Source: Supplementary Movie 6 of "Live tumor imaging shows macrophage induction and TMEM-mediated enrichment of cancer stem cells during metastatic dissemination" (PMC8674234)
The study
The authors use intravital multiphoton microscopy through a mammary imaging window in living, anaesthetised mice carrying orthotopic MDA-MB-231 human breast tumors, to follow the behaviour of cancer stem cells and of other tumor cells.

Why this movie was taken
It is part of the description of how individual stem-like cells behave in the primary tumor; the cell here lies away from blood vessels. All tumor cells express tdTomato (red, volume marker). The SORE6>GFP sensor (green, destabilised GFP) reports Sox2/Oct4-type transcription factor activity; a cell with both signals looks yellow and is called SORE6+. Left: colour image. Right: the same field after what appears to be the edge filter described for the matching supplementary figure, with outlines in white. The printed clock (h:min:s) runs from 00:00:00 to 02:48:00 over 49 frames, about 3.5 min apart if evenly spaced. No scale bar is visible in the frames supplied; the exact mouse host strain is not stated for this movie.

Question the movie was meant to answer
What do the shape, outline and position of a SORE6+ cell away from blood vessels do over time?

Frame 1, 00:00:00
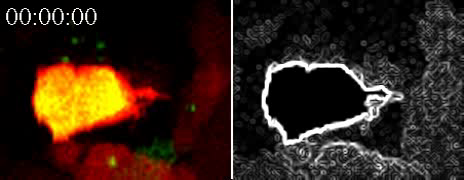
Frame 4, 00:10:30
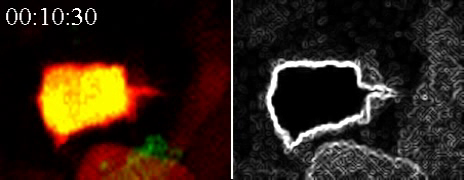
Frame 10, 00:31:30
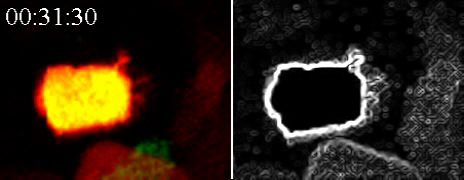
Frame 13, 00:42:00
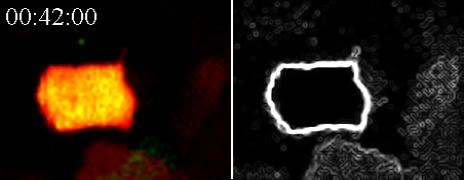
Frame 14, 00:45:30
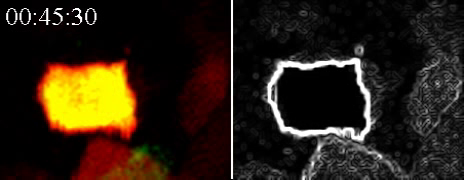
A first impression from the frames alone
A sensor-poor sector behind a recurring notch: one cell with compartments, or two cells?. Seen in frames: the quadrant toward the rear and away from the neighbour below repeatedly has lower sensor signal relative to tdTomato than the rest (for example 00:00:00, 00:10:30, 00:31:30, 01:45:00, 02:23:30-02:48:00). Its border is sometimes abrupt and runs inward from the dip in the margin. The dip softens mid-movie but returns at nearly the same site from about 02:09:30. When GFP is less saturated (02:16:30-02:20:00), the front half clearly keeps more sensor signal than the rear. Established knowledge: freely diffusing GFP should spread evenly through one continuous cytoplasm, apart from organelles, nucleus and thickness. Inference: this may be a tight doublet (for example sister cells with different sensor levels), a nuclear or vacuolar exclusion zone, or a thinner part where GFP drops below saturation. A doublet would change every statement about polarity and lack of net movement.

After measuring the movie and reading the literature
Dim corner of a tumor cell, probably thickness
One corner of this bright tumor cell shows less green signal for most of the movie, but the red channel needed to correct for cell thickness is overexposed, so whether it is a thin part of one cell (likely) or a second cell (not excluded) cannot be decided from this movie.

The test that would decide this finding cannot be run. To say a corner is poor in sensor 'relative to tdTomato' one needs a working red channel, and in this movie red is near its ceiling: quadrant means are 251-253 in 49 of 49 frames. No nuclear or membrane label exists either.

What is seen, in one cell: the rear, far-side quadrant has the lowest displayed green signal in 46 of 49 frames. In four less saturated frames the dimmest quarter has 74-80% of the brightest quarter's signal. A shallow dip, 2-5 pixels, stays near the same site.

What is inferred: a thinner or partly sampled region of one cell. Three other SORE6+ cells have 49 frames with usable red. Green contrast of 0.80 or lower occurs in two of these cells (15 of 18 and 9 of 22 frames). The green/red ratio is flatter than green alone in 46 of 49 frames and never falls to 0.80. Clipping red in software reproduces a false sector of this size in 6 of 6 frames tested. So clipping plus uneven thickness is enough to make the pattern. It does not prove that it did so here.

Several measurements go against this reading. The third cell never shows such strong green contrast (0 of 9). In Movie 1 the dim side wanders, whereas here it keeps one corner for 2.8 hours. The transition, 12-41 pixels wide, is narrower than a linear ramp (45-176), and a simulated doublet with an oblique interface gives 6-70. My earlier argument that the border was too broad for two cells therefore fails. The lack of coupling between notch and border (r=0.05) is weak, because both hardly move.

The abrupt look has ordinary contributors. In frames 2-4, including the cited 00:10:30, a 20-27 level step lies exactly at column 80, a multiple of 16, which is probably a video block edge. Later, green itself clips. At frame 13, one of the less saturated frames, neighbours dim as well.

The paper shows this cell as one CSC in Fig. S4b and marks only protrusions. Fig. 2, S3, S4, the Methods and the review passages read give no within-cell ratio. The principle that thickness shapes intensity is established (PMC8418531), and sister cells with unequal reporter are known in culture (PMC5833898).

Verdict: thickness or sampling plus clipped red, about 70%; doublet about 12%; organelle exclusion about 10%. Raw unclipped stacks would settle it.

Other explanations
Tight doublet or sister cells with different sensor levels, about 0.12. For: deficit in 46 of 49 frames at one corner; notch recurs near the same site; transition width (12-41 px) fits an oblique interface (6-70 px). Against: no separation or cleft seen in red or edge-filter panels over 49 frames (red clipping could hide a fine cleft); the gradient direction turns between about -80 and -25 degrees in the less saturated frames. 

Nuclear, vacuolar or organelle exclusion, about 0.10. For: these displace soluble GFP (established knowledge). Against: the low area reaches the margin and spreads over the whole rear half in frames 40-41, unlike an enclosed round hole. No nuclear label to test it. 

Codec or GFP saturation alone, about 0.05. For: x=80 step in 3 frames; clipped late frames. Against: deficit persists in the less saturated frames. Explains sharp edges, not the deficit. 

True sensor polarity in one cytoplasm, about 0.03. Against: soluble GFP should mix (established knowledge); 0 of 49 unclipped frames in other cells show G/R of 0.80 or lower.

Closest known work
PMC8418531 (opened) is nearest: signal rises with cell thickness and ratioing is meant to remove volume effects; wrong handling gives false gradients. Same principle. Differs: background and noise at thin edges of cultured cells, not a clipped volume marker in vivo. 
PMC5833898 (opened): Nanog-GFP differs between sister embryonic stem cells as much as between non-sisters after differentiation starts. Same as the doublet rival's premise; differs in species, reporter, culture, and in that division was observed. 
PMC8674234 (source, opened): same cell, no sector discussed. 
PMC8482671 and PMC9289117 (not opened, abstracts): reviews of asymmetric division. 
Left as new: nothing established; only the practical point that this movie's red clipping blocks any statement about where the sensor lies within the cell.

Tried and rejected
Transition width as a test against a doublet: first run suggested a doublet gives 4-8 px, but 12 randomised runs gave 4-16 px and oblique interfaces 6-70 px, so this argument is withdrawn. Widths in Movies 1, 3 and 4 range 4-67 px, so they do not discriminate either. Notch-border coupling: r=0.05, weak. Codec grid as sole cause: rejected, deficit in 46 of 49 frames. Whole-cell GFP fall at frame 13 as biology: rejected, neighbours dim too. Cell GFP against neighbour red over the movie r=0.03, so the slow fading of neighbours is not shared by this clipped cell. Same cell in Movie 9: not identifiable.

